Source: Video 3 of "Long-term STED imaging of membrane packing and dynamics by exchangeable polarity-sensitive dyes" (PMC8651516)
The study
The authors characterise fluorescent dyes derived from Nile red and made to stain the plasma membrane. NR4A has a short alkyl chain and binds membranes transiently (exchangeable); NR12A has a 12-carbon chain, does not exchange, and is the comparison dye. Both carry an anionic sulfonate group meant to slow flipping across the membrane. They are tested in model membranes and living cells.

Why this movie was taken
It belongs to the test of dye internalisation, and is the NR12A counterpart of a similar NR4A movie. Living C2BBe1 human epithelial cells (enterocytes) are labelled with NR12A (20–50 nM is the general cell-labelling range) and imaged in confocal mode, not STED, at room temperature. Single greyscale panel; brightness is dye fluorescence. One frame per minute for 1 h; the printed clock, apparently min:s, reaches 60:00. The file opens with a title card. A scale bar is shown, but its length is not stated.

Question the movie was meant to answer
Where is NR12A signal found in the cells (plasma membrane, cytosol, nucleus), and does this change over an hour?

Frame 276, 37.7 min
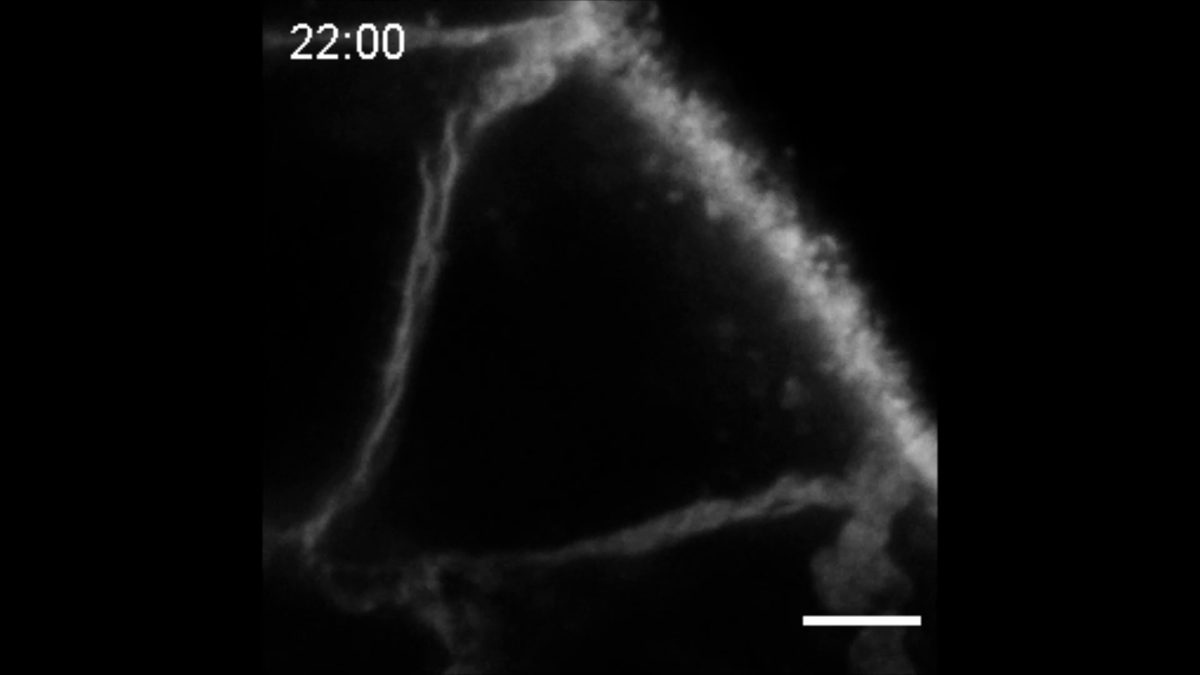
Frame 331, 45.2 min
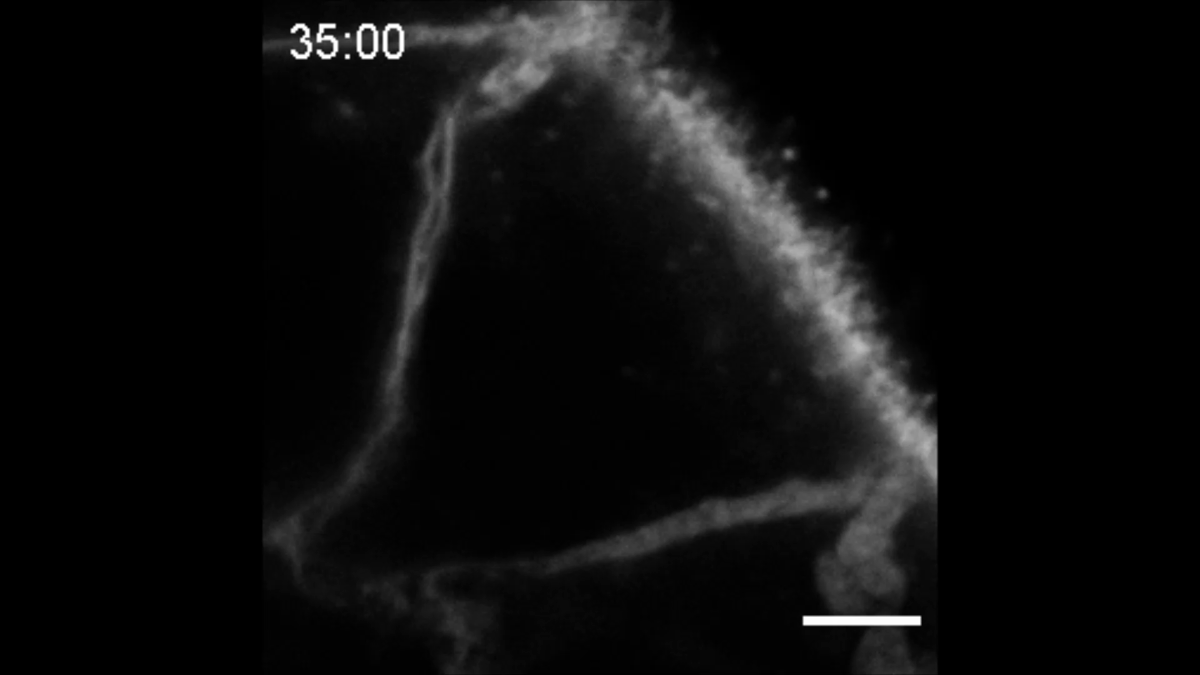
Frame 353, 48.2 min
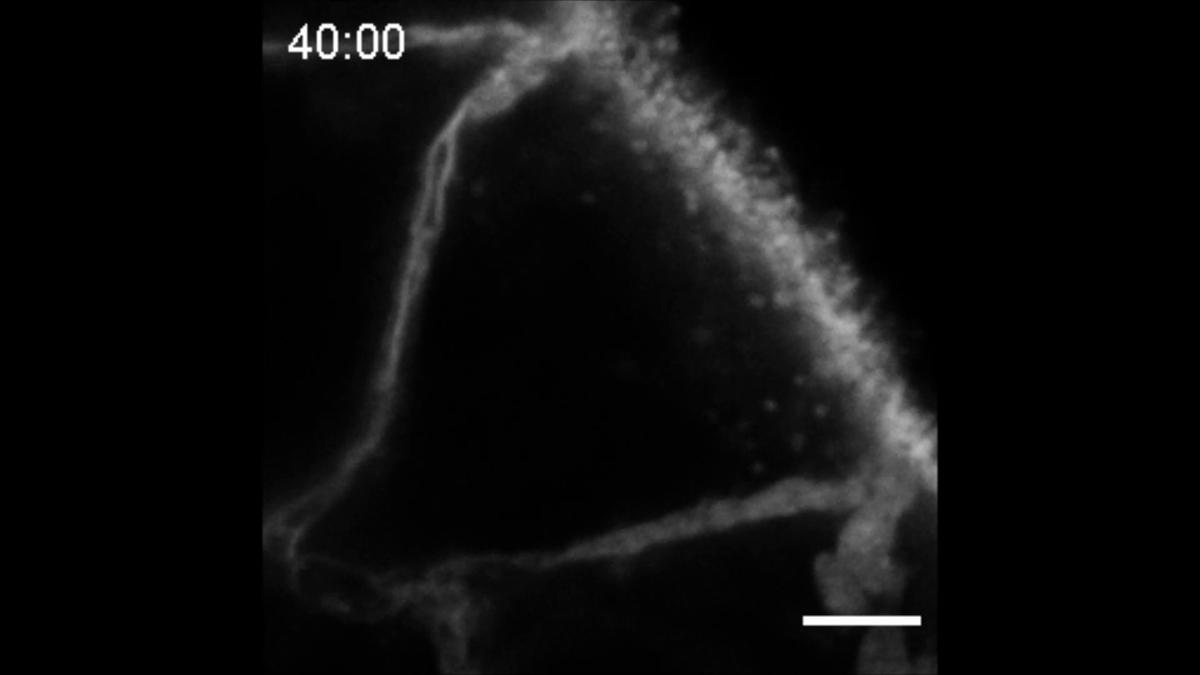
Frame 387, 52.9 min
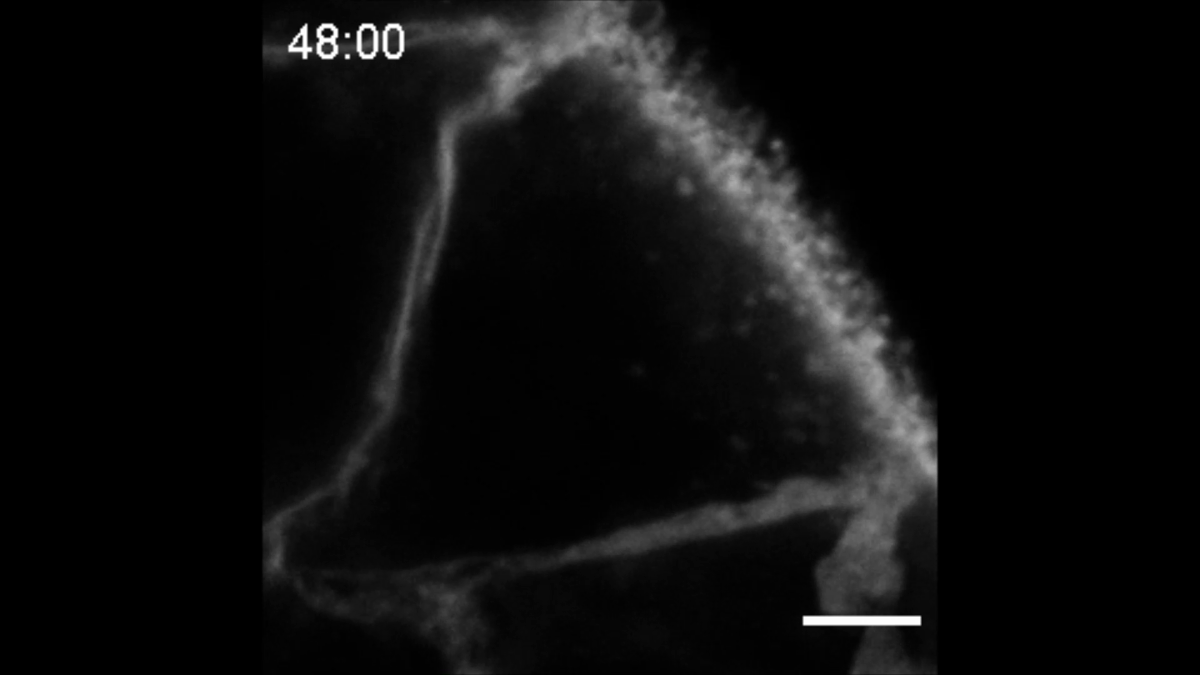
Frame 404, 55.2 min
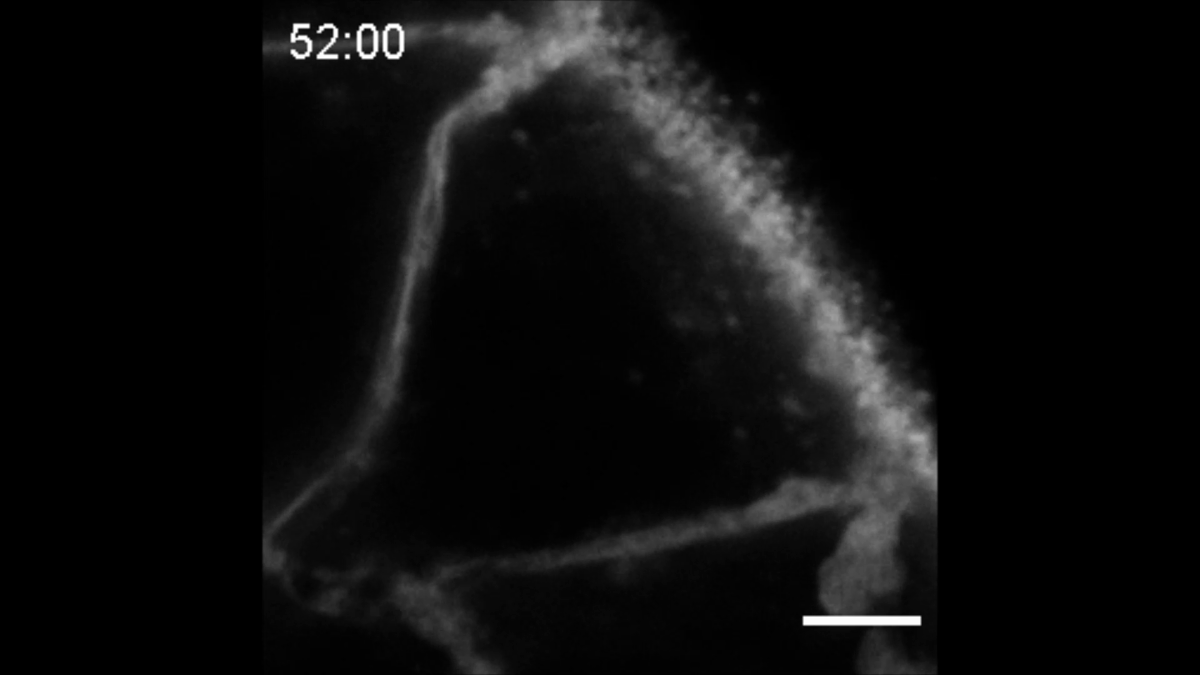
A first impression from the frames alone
A lone deep punctum recurs at nearly the same place for over half an hour. Seen: at clock times 19, 35, 36, 39, 48, 51 and 52 min a single faint punctum lies in an otherwise black region, by eye always within about 1.5 µm of the same spot. The notes followed it only from 48 to 54 min. It wanders slightly, so a fixed camera or detector defect is unlikely. Inference: carriers may repeatedly dock at, or one compartment may stay near, a fixed deep station such as a pericentrosomal recycling compartment, entering and leaving the section. Alternatives are an infolding of the upper or lower cell membrane that pokes into the plane, or chance reappearance of unrelated carriers.

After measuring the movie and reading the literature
Deep spots slide along one cleft-like track
In the one gut cell that could be followed, the faint dyed spots deepest in the dark interior do not hold one fixed position; most lie on one narrow line about 3 µm long that runs inward from the edge of the dark area, as vesicles in a groove of the nucleus might, though no nuclear marker was used.

What could not be tested comes first: there is one cell, no DNA or envelope marker and no z-stack. Where the spots are, and that they move, is seen; what they sit in is inferred.

The first reader saw a faint lone spot return to one deep place and suggested a fixed station. The spot is real, but the geometry is different. In the 61 one-minute images spots are present there in 28 of 46 frames from 15 min, including every frame from 35 to 54 min. They move, flicker and survive video refresh frames.

They mark a line more than a point. Pooled positions extend 2.6-3.2 µm along it and scatter 0.12-0.15 µm across it. A line fitted to minutes 15-40 predicts later spots to within 0.23 µm. Counted as five visits, the shared line is still unlikely if each visit is turned at random about its centre (p 0.032), but only one visit, 35-46 min, clearly traces it. Another runs at a different angle, one barely moves and two have one or two spots. Clustering by visit is weak (p 0.035-0.41). At several times two spots share the line, and 22 of 24 detections deeper than 2 µm lie on it.

The dark area, most simply the nucleus, is notched where the line begins. In 14 frames without spots this notch is larger than any elsewhere along the measured edge at two brightness levels, but not at three others, where a larger or equal indentation lies elsewhere. A faint streak joins spot to cytoplasm at 37-38 min. A strip of cytoplasm indenting the nucleus, occupied by dyed carriers, fits best, at about even odds. The NR4A cell, with spots in a nuclear bay, is a loose example. The main rival is a carrier on a microtubule passing above or below the nucleus. A z-stack with DNA and lamin labels would decide. A stationary compartment does not fit the travel, though a centrosome in the bay is not excluded.

The paper does not report it. Its stills of this same cell, even enlarged, do not show the spots, and neither do its CHO side views; its plot averages whole regions. Late endosomes moving in nuclear invaginations are already filmed in colon cancer cells (PMC8363911), with earlier work (PMC5362417). At best this is a new case of a known kind: surface-dyed carriers in one enterocyte, seen over about 40 minutes.

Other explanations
1. Carriers on one microtubule over or under the nucleus. FOR: a narrow line, motion both ways, good tracing by one visit. AGAINST: does not by itself give a notch in spot-free frames, though that notch depends on level. About 0.25.
2. Fixed pericentrosomal recycling compartment (first reader). FOR: still at 47-54 min; NR12S labels the recycling compartment (PMC5681288). AGAINST: 2.6-3.2 µm of travel, two spots at once, mostly empty before 35 min. A centrosome in the bay is not excluded. About 0.1.
3. Infolded surface membrane or tubule crossing the plane. FOR: line and streak. AGAINST: discrete spots that change in number and place, far dimmer than surface membrane. About 0.08.
4. Chance reappearance of unrelated carriers. FOR: clustering by visit p 0.035-0.41. AGAINST: the shared line. About 0.07.
5. Codec, detector or noise. AGAINST: moves, 16-81x noise, survives refresh. Under 0.01.

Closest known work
Nearest: PMC8363911 (opened): Rab7 late endosomes filmed moving inside nuclear-envelope invaginations of SW480 colon cancer cells. Same: carriers moving in a nuclear channel of a human colon-derived line. Differs: tagged proteins, ER marker, 5-10 min movies. Left as new: surface-dyed carriers in one C2BBe1 cell over about 40 min, if the groove is real.
PMC5362417 (opened): late endosomes at nuclear invaginations, live and fixed, carrying internalised vesicle cargo.
PMC4579783 (opened): endosomes docked, largely static, on the nuclear envelope; could fit the 47-54 min pause.
PMC3976414 (opened): endosomal proteins in nuclear intrusions of fly tissue.
PMC5681288 (opened): NR12S labels the recycling compartment; not about the nucleus.

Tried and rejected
Fixed station as stated: rejected, because the spots travel. Clustering by frame (p 0.0 of 2,000) ignores dependence; by visit p is 0.035-0.41, so it is not used. The earlier notch evidence used windows containing some spots (21, 23, 56, 57 min); repeated on 14 spot-free frames it holds at levels 3.5 and 4 but not at 2.5, 3 or 5. The first detection pass mixed in lateral membranes. Weak maxima near 0.5 are codec residue. Minutes 18-20 lie 0.27 µm off the later line; 2.2% of equal-depth positions lie in a band that wide, set after seeing the data. The NR4A concavity table did not follow one structure. mmc5 gives no test.

